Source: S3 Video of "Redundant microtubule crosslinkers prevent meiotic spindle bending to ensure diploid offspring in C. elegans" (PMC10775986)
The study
The authors film female meiosis in fertilised eggs inside anaesthetised adult C. elegans, and remove spindle proteins singly or in combination (the kinesin-5 BMK-1, the microtubule bundler SPD-1/PRC1, the kinesin-4 KLP-19, the doublecortin-family protein ZYG-8) to test what each does in the anaphase spindle.

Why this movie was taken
It is an example of double depletion, bmk-1(ok391), a deletion of the C-terminal half of the protein, combined with spd-1(RNAi). GFP::Tubulin (green) labels microtubules and mCherry::H2B (red; orange-yellow where it overlaps green) labels chromosomes. It is one panel, a single focal plane from a spinning disk confocal, with focus adjusted by hand during filming. The methods give 5 s between image pairs; 153 frames would then be about 13 min, but no clock is printed. There is no scale bar; camera pixels were 65 or 46 nm, which one is not stated for this movie. The caption does not say whether this is meiosis I or II.

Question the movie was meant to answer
How do the spindle and the chromosomes behave during and after anaphase when both proteins are depleted, and where do the chromosomes end up?

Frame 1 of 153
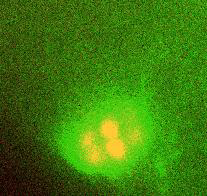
This is a fertilised worm egg completing female meiosis. Its spindle has no centrosomes, so motors and crosslinkers organise the microtubules into two poles around the chromosomes. In normal C. elegans meiosis, the spindle sits at the cortex, then shortens and turns one pole toward it as anaphase begins. The chromosome sets first separate within the short spindle, then move farther apart as it elongates and microtubules fill the space between them. The cortical set is expelled in a polar body, and the inner set stays in the egg. Kinesin-5 can crosslink and slide antiparallel microtubules, and SPD-1/PRC1 bundles them where they overlap. Removing both tests whether the anaphase spindle can still hold together, push the chromosomes apart and deliver one set to a polar body.

The egg now has a compact, microtubule-rich spindle near its edge, with GFP::Tubulin dense around the chromosomes. Two H2B-marked bodies are sharp and central, while dimmer ones on both sides probably lie outside this focal plane. No two separated sets with a microtubule-filled gap are evident, so the spindle is probably at metaphase or just before separation, though its tilt leaves this and the pole positions uncertain. Chromosome number alone would not distinguish meiosis I from II.

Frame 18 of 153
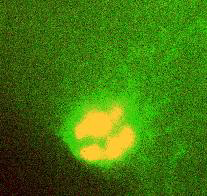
The spindle has entered early anaphase: cohesion between the paired chromosomes has probably been released, and two sets are moving apart while the spindle contracts. H2B-marked bodies that were paired face to face now form two roughly parallel rows, one deeper in the egg and one near the cortex, with a narrow gap containing GFP::Tubulin. The two sharp bodies of the first frame were therefore probably partner halves of one pair. Over about 85 s, neighbours within each row crowd together until they merge at this resolution, although some of the brightening probably reflects chromosomes entering focus.

The tubulin envelope has shrunk around them, as normally happens at anaphase onset in this species. Separation is still modest, so initial parting can begin despite loss of BMK-1 function and SPD-1 depletion. The sets lie obliquely to the cortex, so the spindle may not have finished rotating. Whether it can elongate is still untested.

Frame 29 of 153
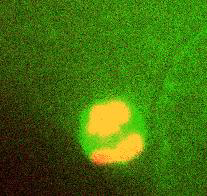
The spindle is continuing anaphase, with the chromosomes moving toward its two ends while the spindle itself stays short. Over about 55 s the gap between the H2B sets widens and center-to-center separation grows by a fifth to a quarter, yet the GFP::Tubulin envelope loses more than a third of its area and rounds up. This is anaphase A-like, with chromosomes approaching shrinking poles rather than poles being pushed apart. Tubulin thins over the outer faces of both sets but persists along the sides and in the gap, consistent with polar microtubules disassembling. One end of the cortical set now shows H2B with little overlapping tubulin, so it has probably reached the spindle's edge against the cortex.

The inner set has gathered into one lobed mass, while the cortical set forms a curved band. Their axis still looks oblique to the cortex. Neither BMK-1 function nor normal SPD-1 levels therefore seem essential for this early separation, and the spindle remains in one piece; elongation has not yet begun.

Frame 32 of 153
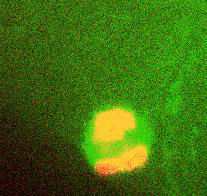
The spindle is still in the anaphase A-like phase, and only about 15 s have passed, so the advance is small. The clear space between the H2B sets widens further, while the distance across their outer edges grows only slightly. This is partly because the chromosome masses are compacting or changing shape, with the cortical set flattening into a thinner band, so spindle elongation is not yet convincing.

GFP::Tubulin is retreating further from the outer face of the cortical set: the patch of H2B with little overlapping tubulin now spreads along more of that edge. This supports continued loss of polar microtubules there. The inner set still has a thin tubulin rim. Microtubules remain along both flanks and between the sets, so the spindle still holds together without full BMK-1 or SPD-1 function.

The spindle's shift across the field is probably largely movement of the egg, since nearby cytoplasmic tubulin shifts similarly.

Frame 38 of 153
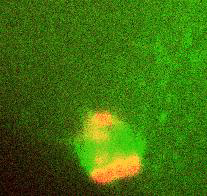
The spindle is finishing anaphase A-like movement, and most of its microtubules now lie between the chromosome sets. Over about 30 s the H2B sets draw apart by perhaps another quarter center to center, but the distance across their outer edges grows only slightly, so sustained elongation is still not evident. The outer face of the inner set now also shows H2B with little overlapping tubulin, as the cortical set did earlier, suggesting that microtubules are being lost at both poles. GFP::Tubulin still fills the gap and flanks as a broad mass, so microtubules can occupy this region despite the double depletion; whether they are bundled well enough to push is unknown.

The cortical set straightens into a compact bar. The inner set dims and seems to shrink mainly in the last 10 s, probably because it is tilting or drifting out of focus, so its separation is less certain. A small H2B spot near the cortical set could be lagging chromatin or part of a chromosome entering this plane.

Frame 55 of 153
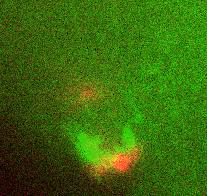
The spindle has begun to elongate, and the microtubules between its chromosome sets are separating into two arms. Over about 85 s the H2B sets draw roughly 70% farther apart, center to center. Their outer edges now spread too, by nearly a third, mostly through inward movement of the inner set. This is anaphase B-like, so the double depletion does not block it. In earlier work neither BMK-1 nor SPD-1 was found to contribute positively to anaphase B separation in oocytes (PMC5684144), so another force probably pushes the sets apart.

The broad GFP::Tubulin mass first opens on one side, then divides into two diverging arms with a cleared space between them. A tapering arm still reaches toward the inner set until about 15 s before this frame; now both arms appear only near the cortical set. The inner set blurs over the same seconds, so the inner parts of the arms have probably left the plane rather than disappeared. Without SPD-1 bundling and BMK-1 crosslinking, microtubules may splay instead of staying together, although bundles lying in parallel around a hollow center would look similar in one plane.

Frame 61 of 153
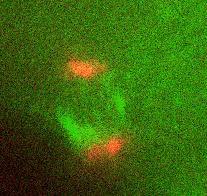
The spindle is still elongating and still spans the gap between its chromosome sets, but through curved peripheral microtubules around a tubulin-poor center rather than one cohesive midzone. As focus shifts toward the inner H2B set, one flank resolves, about 10 s before this frame, into a thin bowed bundle running from the cortical set almost to the inner one.

That bundle now appears as a short, bright segment midway between the sets, with faint tubulin toward the inner one. Its cortical end may be detaching or depolymerizing, or leaving the plane. The opposite arm narrows but still splays outward, without visibly reaching the inner set. Poor lateral bundling without BMK-1 function and SPD-1 probably lets the arms bow apart.

Over about 30 s the chromosome sets separate by about 12%, almost all of it in the last 15 to 20 s and rising at each step, so elongation probably continues, although refocusing accompanies it. The inner set's reappearance confirms it remains compact. No polar body is evident yet.

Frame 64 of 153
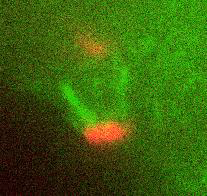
The spindle is still lengthening slowly. Over about 15 s the H2B sets move another 6% apart, a little at every step, so this continues the rise of the preceding seconds; a focus shift back toward the cortical set makes the exact amount uncertain. Two splayed microtubule arms still flank a tubulin-poor center, with no cohesive midzone between the chromosome sets. The cortical set again appears as a compact, continuous bar, so its earlier patchiness was probably focal, as is the inner set's present dimming.

The arm nearer the egg edge now resolves as a thin, straight bundle rooted beside the cortical set and reaching farther inward than before, its far end still short of the inner set. Its microtubules may be growing, sliding or zippering together, or the broader base may have left the plane. Some bundling therefore persists within each arm, probably through other crosslinkers, while the arms fail to hold to each other. The opposite bundle is fainter, but weak tubulin again extends almost to the cortical set, which weakens my suggestion that its cortical end was detaching. No polar body is evident.

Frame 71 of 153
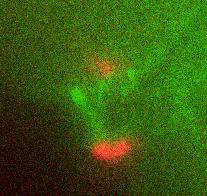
The spindle reaches its greatest length and stops elongating over this 35 s. The H2B sets lie about 5% farther apart 10 s in, then draw roughly 10% closer. Over the same seconds the axis joining them, until now about 50° from perpendicular to the egg edge, begins to turn more upright to it. Weakly linked arms may no longer resist compression, but tilt or refocusing could produce the same small change.

Both splayed arms stay straight for the first 20 s, and a third, thin bundle shows faintly between them after about 10 s. With a focus change soon after, the arm farther from the egg edge fades to fragments and the central bundle becomes clear, reaching the inner set and converging near the cortical set before dimming again. The central space is therefore not as empty of microtubules as I described.

The arm nearer the egg edge thins toward the cortical set but stays bright at its far end. Microtubules there may be depolymerizing while a better-bundled overlap survives, or the arm may be tilting. The cortical set now looks bilobed, perhaps also from focus, and no polar body is evident.

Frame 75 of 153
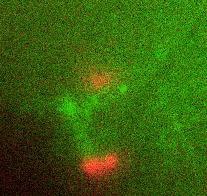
The spindle is stalled rather than collapsing. Over about 20 s the H2B sets stay the same distance apart within a few percent and move across the field together with the egg. The slight approach in my last note did not continue, so compression of weakened arms now looks less likely than tilt or refocusing.

The microtubules still fan out instead of forming one midzone. The central bundle I saw dim is clear again within 5 s and stays visible, meeting the arm nearer the egg edge in a Y that opens toward the inner set. GFP::Tubulin is strongest at the branch tips nearer the inner set and weak toward the cortical set. These tips, with a compact spot beside the inner set, may be separate surviving overlaps that would normally be gathered together by SPD-1 and BMK-1, although GFP::Tubulin cannot show polarity. The edge arm is also becoming more diffuse, through loosening or defocus. No polar body is evident.

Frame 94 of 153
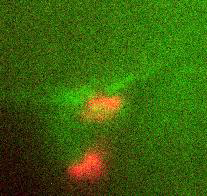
The spindle is losing its separation: the chromosome sets come back toward each other by nearly 30% over about 95 s. After a brief pause early on the approach is fairly steady, mainly as the inner set moves toward the edge while the cortical set stays near it. The axis joining the sets also swings by about 15°, from about 40° to about 25° off perpendicular to the egg edge. Both sets are now fairly sharp in one plane, so tilt is unlikely to explain the shortening. The stall in my last note was therefore temporary.

The midzone no longer spans the gap. The stem of the Y fades within about 15 s, and the inner set crosses the level of the remaining GFP::Tubulin, which ends up beside and beyond it, with a patch toward the egg edge and a straight bundle on its deep side, leaving only diffuse tubulin between the sets. Without SPD-1 and BMK-1 crosslinking, the spindle is probably too weak to resist bending, so it may have buckled, bringing its ends together and leaving its bundles on the deep side. In the study's other movie of this genotype the spindle visibly bows into an arc as its sets come together, which supports this reading, though no arc is resolved here. Microtubule loss or movement out of plane could contribute. No polar body is evident.

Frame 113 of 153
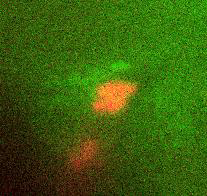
The collapse of the spindle ends and the chromosome sets begin to move apart again. Over the first 25 to 35 s the H2B sets draw about 12% closer, then separate steadily and end about as far apart as they began. The axis joining them keeps turning, from about 25° to within about 10° of perpendicular to the egg edge. No spindle-spanning bundle reappears between them, so nothing visible in this plane pulls or pushes them; cortical contraction or cytoplasmic movement could, as could microtubules at another depth.

For the first 30 to 45 s, the GFP::Tubulin bundles lie end to end across the deep side of the inner set, roughly crosswise to the line joining the sets. They then separate into patches, which persist until the last 10 s, when only one short bright segment and diffuse tubulin remain. That final loss comes with a jump in focus that sharpens the inner set and blurs the cortical one in the same frame, so it cannot be read as disassembly.

The cortical set fades only at the end, through defocus. Its faint H2B tail toward the inner set recurs before then, and could be trailing chromatin or an out-of-focus part of the same mass. Tubulin is sparse around this set in this plane, but no ring or membrane boundary shows a polar body.

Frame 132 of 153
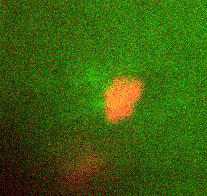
The chromosome sets continue to draw apart, although no bundle between them is visible to push them. Over about 95 s their separation grows by about a fifth, nearly all within the first 50 s. The gain is partly a refocusing of the cortical set, but the rise began earlier and runs through views focused on either set, so refocusing alone does not explain it. The line joining the sets is now within about 5° of perpendicular to the egg edge. Cortical or cytoplasmic movement, or microtubules at another depth, could carry the sets.

A GFP::Tubulin bundle reappears on the inner set's deep, edge-facing side within about 10 s, as focus returns to the cortical set, and stays visible for over a minute. Over the last 15 s it shortens and fades to weak patches while the inner set is sharp and the cortical set dims further, so disassembly and a small change of depth cannot be told apart.

When in focus, the cortical set is a compact elongated mass in surroundings poor in tubulin in this plane, with a dimmer H2B extension toward the inner set. That extension may be trailing chromatin or part of the same mass at another depth. This fits chromosomes at the cortex or in a forming polar body, but no boundary distinguishes these. The inner set stays condensed inside the egg.

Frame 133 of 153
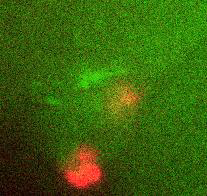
The spindle has probably changed little in these 5 s; a jump in focus from the inner to the cortical chromosomes shows that substantial microtubule bundles survive. A dense, tapered GFP::Tubulin bundle reappears on the deep, edge-facing side of the inner set, with a shorter segment nearer the egg edge. In metaphase spindles of this species microtubules exchange within seconds (PMC8225387), so speed alone does not exclude regrowth, but both return just as the inner set blurs and the cortical set sharpens, which makes a change of depth far more likely. The remnants therefore lie nearer the cortical set's depth.

The two sets also occupy different depths, so in-plane distance underestimates their true separation. Their apparent distance rises by about 8% with the refocusing, which need not be movement, and no bundle is visible between them. The cortical set is again a bilobed H2B mass with little overlapping tubulin, with its dimmer extension pointing inward. No boundary yet shows whether this set is inside a polar body.

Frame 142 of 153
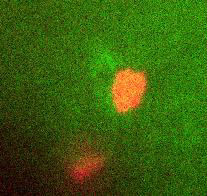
The spindle remnants persist beside the inner chromosomes, and the two chromosome sets creep slightly farther apart over these 45 s. The dense GFP::Tubulin bundle on the inner set's deep, edge-facing side dims partly, then recovers as focus returns to the cortical set. It shrinks to weak patches only once the inner set is sharp, so its visibility follows focus and its fading cannot be read as depolymerization. A faint tubulin fringe also lies along the inner set's edge-facing side, but no bundle spans the gap in this plane.

The H2B sets gain about 6% in separation, rising gradually, mainly as the inner set moves deeper into the egg while the cortical set stays put. Part may be focal, but compared with views about a minute earlier in which the inner set was equally sharp, the sets are clearly farther apart, so at least some of this is movement. The inner set is one compact, lobed block inside the egg, still condensed with no sign of a pronucleus. The cortical set remains at the edge, its dimming focal. It is probably at the cortex or in a polar body, but still without a visible boundary.

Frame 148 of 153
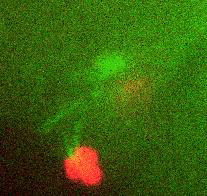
The spindle probably changed little over these 30 s, but more of it survives than a view focused on the inner chromosomes shows. For 20 s the inner H2B set stays sharp and both sets hold their positions, their outward creep having stopped. The focus then shifts sharply, blurring both sets, and settles on the cortical one. Two short GFP::Tubulin strands now meet that set's inward face, and a longer straight bundle runs obliquely through the gap toward the dense patch beside the inner set. They appear together with the change of depth, so these bundles were probably already there, even if their individual microtubules keep turning over. The gap and the surroundings of the cortical set are therefore not empty of microtubules.

The bundles remain splayed, with no compact midzone and no clear connection between the sets. The cortical chromosomes form one lobed mass without an inward tail, so the dim extension seen in other views was probably the mass's own defocused part. Separation is essentially unchanged, and no boundary shows whether this set is in a polar body.

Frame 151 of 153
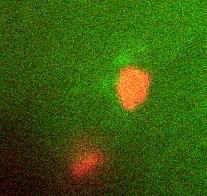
The spindle probably did not change over these 15 s, but it still holds bundled microtubules late in the movie. Five seconds after the last frame, at the cortical set's depth, its short strands resolve into a narrow V. The longer arm reaches about halfway across the gap and meets the oblique bundle, and faint tubulin continues toward the patch beside the inner set. My last note therefore underestimated the link between the sets, although continuity is not proven. Without SPD-1 and BMK-1, other crosslinkers probably keep individual bundles intact but splayed.

All of this disappears within 5 s as focus jumps to the inner set, too abruptly for disassembly. The cortical mass, lobed and notched on its outer face when sharp, again becomes a bar with a dim inward extension, supporting the view that the extension is its own defocused part. The inner set remains a compact block inside the egg. Separation is unchanged, and no polar body boundary is visible.

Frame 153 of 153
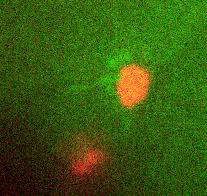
The spindle and chromosomes did not measurably change over these last 10 s. The inner H2B set stays a compact block and separation is constant. Tubulin patches on its deep and edge-facing sides brighten slightly as the cortical set resolves into two lobes, consistent with a small focus shift toward that set rather than regrowth. A dim H2B haze still lies inward of the lobes, fitting a mass tilted in depth.

The movie thus ends with two condensed chromosome masses, one inside the egg and one at its edge, and scattered microtubules instead of a cohesive midzone. Early separation and some elongation occurred despite the double depletion, but the spindle did not stay together, probably because its bundles lacked cross-bridging. Because the sets lie at different depths, the earlier approach I attributed to buckling could partly be tilt. With no boundary visible, polar body extrusion remains unproven, neither completed nor failed.

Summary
The acentrosomal meiotic spindle first draws chromosomes toward its shrinking poles, then normally elongates as microtubules between the sets push them apart. Times assume 5 s per frame. At 0 s the spindle was broad, with paired chromosomes, probably at metaphase. By about 85 s two H2B sets were parting as the spindle contracted. Until about 185 s they separated further with little spindle lengthening, while tubulin cleared from their outer faces (anaphase A-like). The spindle then elongated until about 325 s, when the sets were about 3.4 times as far apart as at 85 s, while the microtubules between them split into diverging arms. It stalled, with bundles arranged in a Y at 370 s. The sets then approached, to about 40% below their greatest in-plane separation by 495 s, and moved apart again, regaining their 370 s separation by about 700 s and holding it. From about 340 to 600 s the axis joining them turned from about 50° off perpendicular to the egg edge to nearly perpendicular. Tubulin bundles persisted off-axis near the inner set; their apparent late loss was largely focal. One condensed set ended inside the egg, the other at its edge.

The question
This movie answers the question partly. In this egg, chromosomes separate and the spindle elongates without full BMK-1 and SPD-1 function (frames 18–66), so neither step strictly requires both. Elongation looks slower than in the study's control movie, where a similar gain took about 21 frames rather than 34, but that compares single eggs. The microtubules splay (frames 55–75), the sets partly return toward each other (frames 75–100), then part again, ending as an inner mass and a mass at the egg edge (frame 153). In the study's other movie of this genotype the midzone stays one bundle, bows and breaks, while the sets meet near the edge and later separate. Failure to stay apart therefore recurs, but splaying into separate arms may not. In the control the outer set ends clearly beyond the egg edge; here no such gap appears. Polar body extrusion still cannot be judged without a membrane marker, and the movie cannot show which protein's loss matters.

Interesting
1. Individual bundles survive while the midzone splays (frames 64–75 and 148–151). Separate crosslinkers may act within and between bundles. The splaying is fairly certain here; the mechanism is a guess, since the other double-depletion egg kept one bundle. Adding KLP-19 or ZYG-8 depletion, with three-dimensional imaging and tagged crosslinkers, would test it.

2. The sets approach, then separate again without a visible spanning bundle (frames 75–143). Tilt may contribute, but the same sequence in the other double-depletion egg makes it probably real. A weak spindle may buckle under cortical compression: in the study's movie with bmk-1 and spd-1 disrupted and the myosin NMY-2 also depleted, the sets keep separating along a thin, fairly straight bundle. My confidence is moderate for the movement and low for what parts the sets again. Fast z-stacks with a cortical marker, and laser cutting of remaining bundles, would help.

3. The cortical chromosomes lie where diffuse tubulin is low, while the inner set sits in tubulin-rich cytoplasm (frames 133 and 153). They may be in a polar body or simply pressed against the cortex. The contrast is clear, its meaning uncertain. A membrane marker filmed to pronuclear formation would show whether they stay out or return.

